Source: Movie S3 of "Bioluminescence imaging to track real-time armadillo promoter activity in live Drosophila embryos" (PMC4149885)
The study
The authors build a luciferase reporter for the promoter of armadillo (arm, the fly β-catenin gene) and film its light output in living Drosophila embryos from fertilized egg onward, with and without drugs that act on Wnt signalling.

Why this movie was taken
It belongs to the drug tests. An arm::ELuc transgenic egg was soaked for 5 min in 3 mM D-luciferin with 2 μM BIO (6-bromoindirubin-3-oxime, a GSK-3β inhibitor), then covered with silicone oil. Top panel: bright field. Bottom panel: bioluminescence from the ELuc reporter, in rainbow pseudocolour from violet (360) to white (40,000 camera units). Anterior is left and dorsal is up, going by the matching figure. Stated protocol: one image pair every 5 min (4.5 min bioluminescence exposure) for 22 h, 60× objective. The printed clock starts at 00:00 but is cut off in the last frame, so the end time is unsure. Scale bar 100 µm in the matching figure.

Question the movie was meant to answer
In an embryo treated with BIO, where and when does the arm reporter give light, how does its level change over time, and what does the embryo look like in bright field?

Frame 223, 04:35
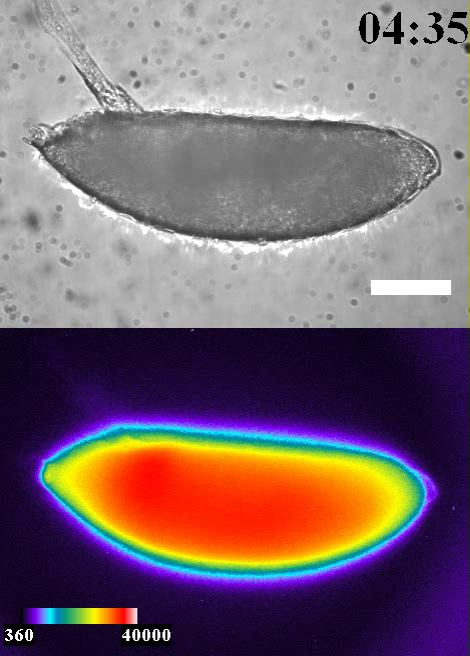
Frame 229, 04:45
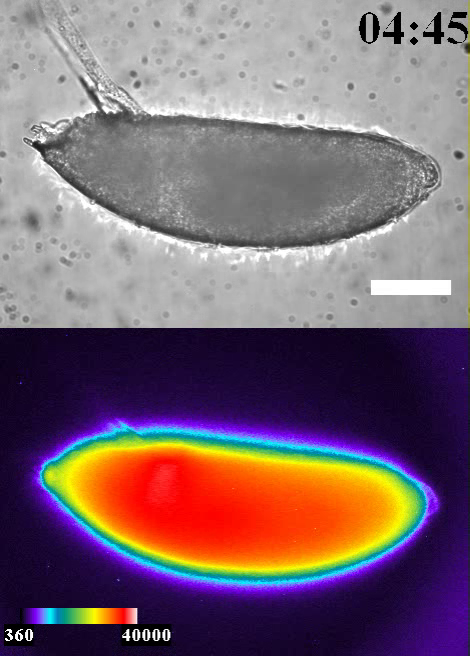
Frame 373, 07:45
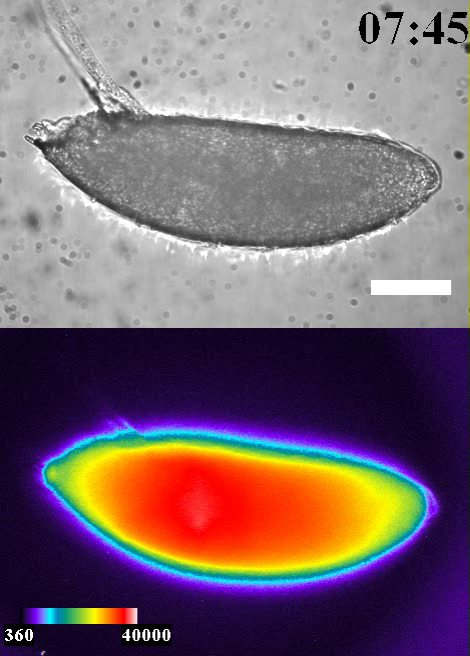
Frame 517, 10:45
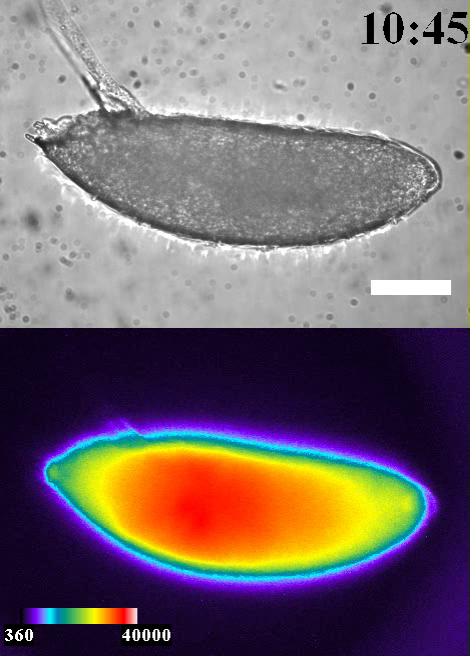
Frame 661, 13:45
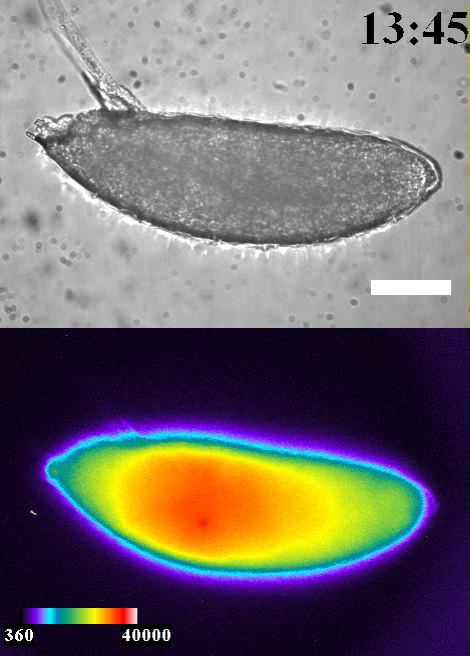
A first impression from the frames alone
A bright body sinks, compacts to a point about 10–15 µm wide, persists for hours and vanishes. The brightest zone at 04:45 is anterodorsal. It broadens and moves back by 05:25, sinks ventrally by 07:45, shrinks from 08:10 to 09:35, and stands out as a point through 13:45 before disappearing by about 15:40. The series suggests one coherent body that condenses, although the broad zone and the point could be separate sources that overlap. Free enzyme should disperse over hours. Candidates are enzyme in an organelle cluster (peroxisomes, if this ELuc keeps a targeting signal), a mitochondria-rich or nuclear aggregate, a small cellular island, or a clear optical channel. The loss while the surrounding core dims only slightly needs its own cause.

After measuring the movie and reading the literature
Faint glowing spot inside a dying fly egg
In the one filmed fly egg soaked in the drug BIO, which did not develop, a spot about 13 micrometres wide and at most 7% brighter than the glow around it appeared at about seven hours and was gone by 15 hours, while the large bright zone it seemed to condense from stayed in place.

Only one BIO-treated egg was filmed, with no vehicle-treated arrested egg, z-stack or stain, so what makes this spot cannot be decided here. That comes first.

The egg does not develop, and from about 4.5 h its contents turn granular. Its light is best read as the glow of a degenerating egg (inference). Within it, the first reader saw a bright body sink, shrink to a point, persist and vanish.

The point is real. In linearised intensity a compact peak rises near 7 h at about two fifths of egg length, ventral of the middle. From 7.4 to 14.7 h it is the strongest interior peak in 42 of 43 time bins, and outside that window it is never above 3.6 noise units in 87 bins. At its sharpest, 12.9 h, it is about 13 µm wide and 7% above its surroundings. It does not simply persist: it brightens to 10 h, blurs and fades at 10.8 h, sharpens to 12.9 h, then fades over two hours and is gone by about 14.9 h.

The sinking and compaction of one body is not supported. With the spot masked, the broad maximum moves about 10 px in the first hours, then stays dorsal of the spot and is still there at the end. The shrinking red-white patch is largely a threshold effect: a dimming hill drops below the top colours while a small peak rises on its ventral side. One measurement leans the other way: the broad zone does become more peaked over these hours, though its centroid moves forward rather than toward the spot.

Artefacts fit poorly. The spot drifts several pixels, apart from the visible texture. Egg-edge widths stay constant, so focus did not swing. The same camera site is empty in the other two movies, but those eggs are too dim to exclude a reflection.

A small, brighter inclusion is the best reading, at about even odds. A clear droplet or channel that passes or focuses core light is a serious rival at so low a contrast. Bright field shows no counterpart for either. Flux within 9 px doubles between 10.8 and 12.9 h, but wider apertures are too noisy to tell added light from light drawn together.

The printed primer ends in Ser-Lys-Leu, the peroxisome signal that gives ELuc a dotted pattern in cultured cells. This permits a peroxisome-rich clump and shows nothing more.

The paper neither mentions nor displays the spot: Fig. 6 skips 7-15 h, and Fig. 7b's boxes miss it. It is a small real curiosity in one egg, and says nothing about arm regulation.

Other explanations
(a) Optical effect inside the egg, a clear droplet or channel passing or focusing core light: about 33%. For: only 7% contrast; bright-field texture coarsens over these hours (interior sharpness 2.3 to 4.8). Against: bright field is not distinctly brighter at the spot (83rd percentile at best). Not excluded.
(b) One coherent body that sinks and condenses: about 9%. For: the area above 98% shrinks toward the spot; an elongated haze lies dorsal of it at 8.7-10.4 h; the broad zone narrows over the same hours. Against: the masked broad maximum stays dorsal and survives the spot.
(c) Instrument: about 8%. Hot pixel rejected by width and drift. Same camera site in S2 gives -15 to +8 counts in every sampled frame, though the last (941) is saturated there; in S1 it is -129 to +103, within the local ring sd. Those eggs were too dim to test a brightness-dependent ghost, but a ghost should follow the core, which dims smoothly. Focus swing: egg-edge widths stay at 9-12 px; bright-field debris sharpness drifts down steadily with no matching swing.
(d) Living cell or organ: unlikely; the paper reports no development in this egg.

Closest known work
PMC4149885 (source, opened): same egg; reports the global course, not the spot. PMC2848861 (passages opened): nearest in substance; ELuc has a C-terminal Ser-Lys-Leu signal and gives a dot-like peroxisomal pattern in NIH3T3 cells. Same enzyme, but tiny organelles in cultured cells. PMC3268744 (passages opened): unfertilised frog eggs die with ATP depletion, acidification and swelling over 24-48 h. Same kind of event, other animal, no luminescent spot in the passages read. PMC5511145 (abstract only): dispersed mitochondria in fly blastoderm. What is left as new is only the description of one transient spot in one arrested, luciferase-carrying fly egg. Nine searches (three general or on ELuc, six on lead ideas) found no match, in the openly licensed titles and abstracts only.

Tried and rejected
First Gaussian fit failed because its search locked on the egg edge; replaced by a fixed window and ring subtraction. Fits before 6.9 h and after 14.6 h are unstable and unused. My first claim that sharpening needed no added light was withdrawn: the 9 px flux doubles and wider apertures are too noisy. My first claim of no other peak above 3.6 rested on sparse sampling and is replaced by the full count. Focus swings and a bright-field counterpart were sought and not found. A faint remnant at (204,200) after 15 h, score 2.0, is not claimed.

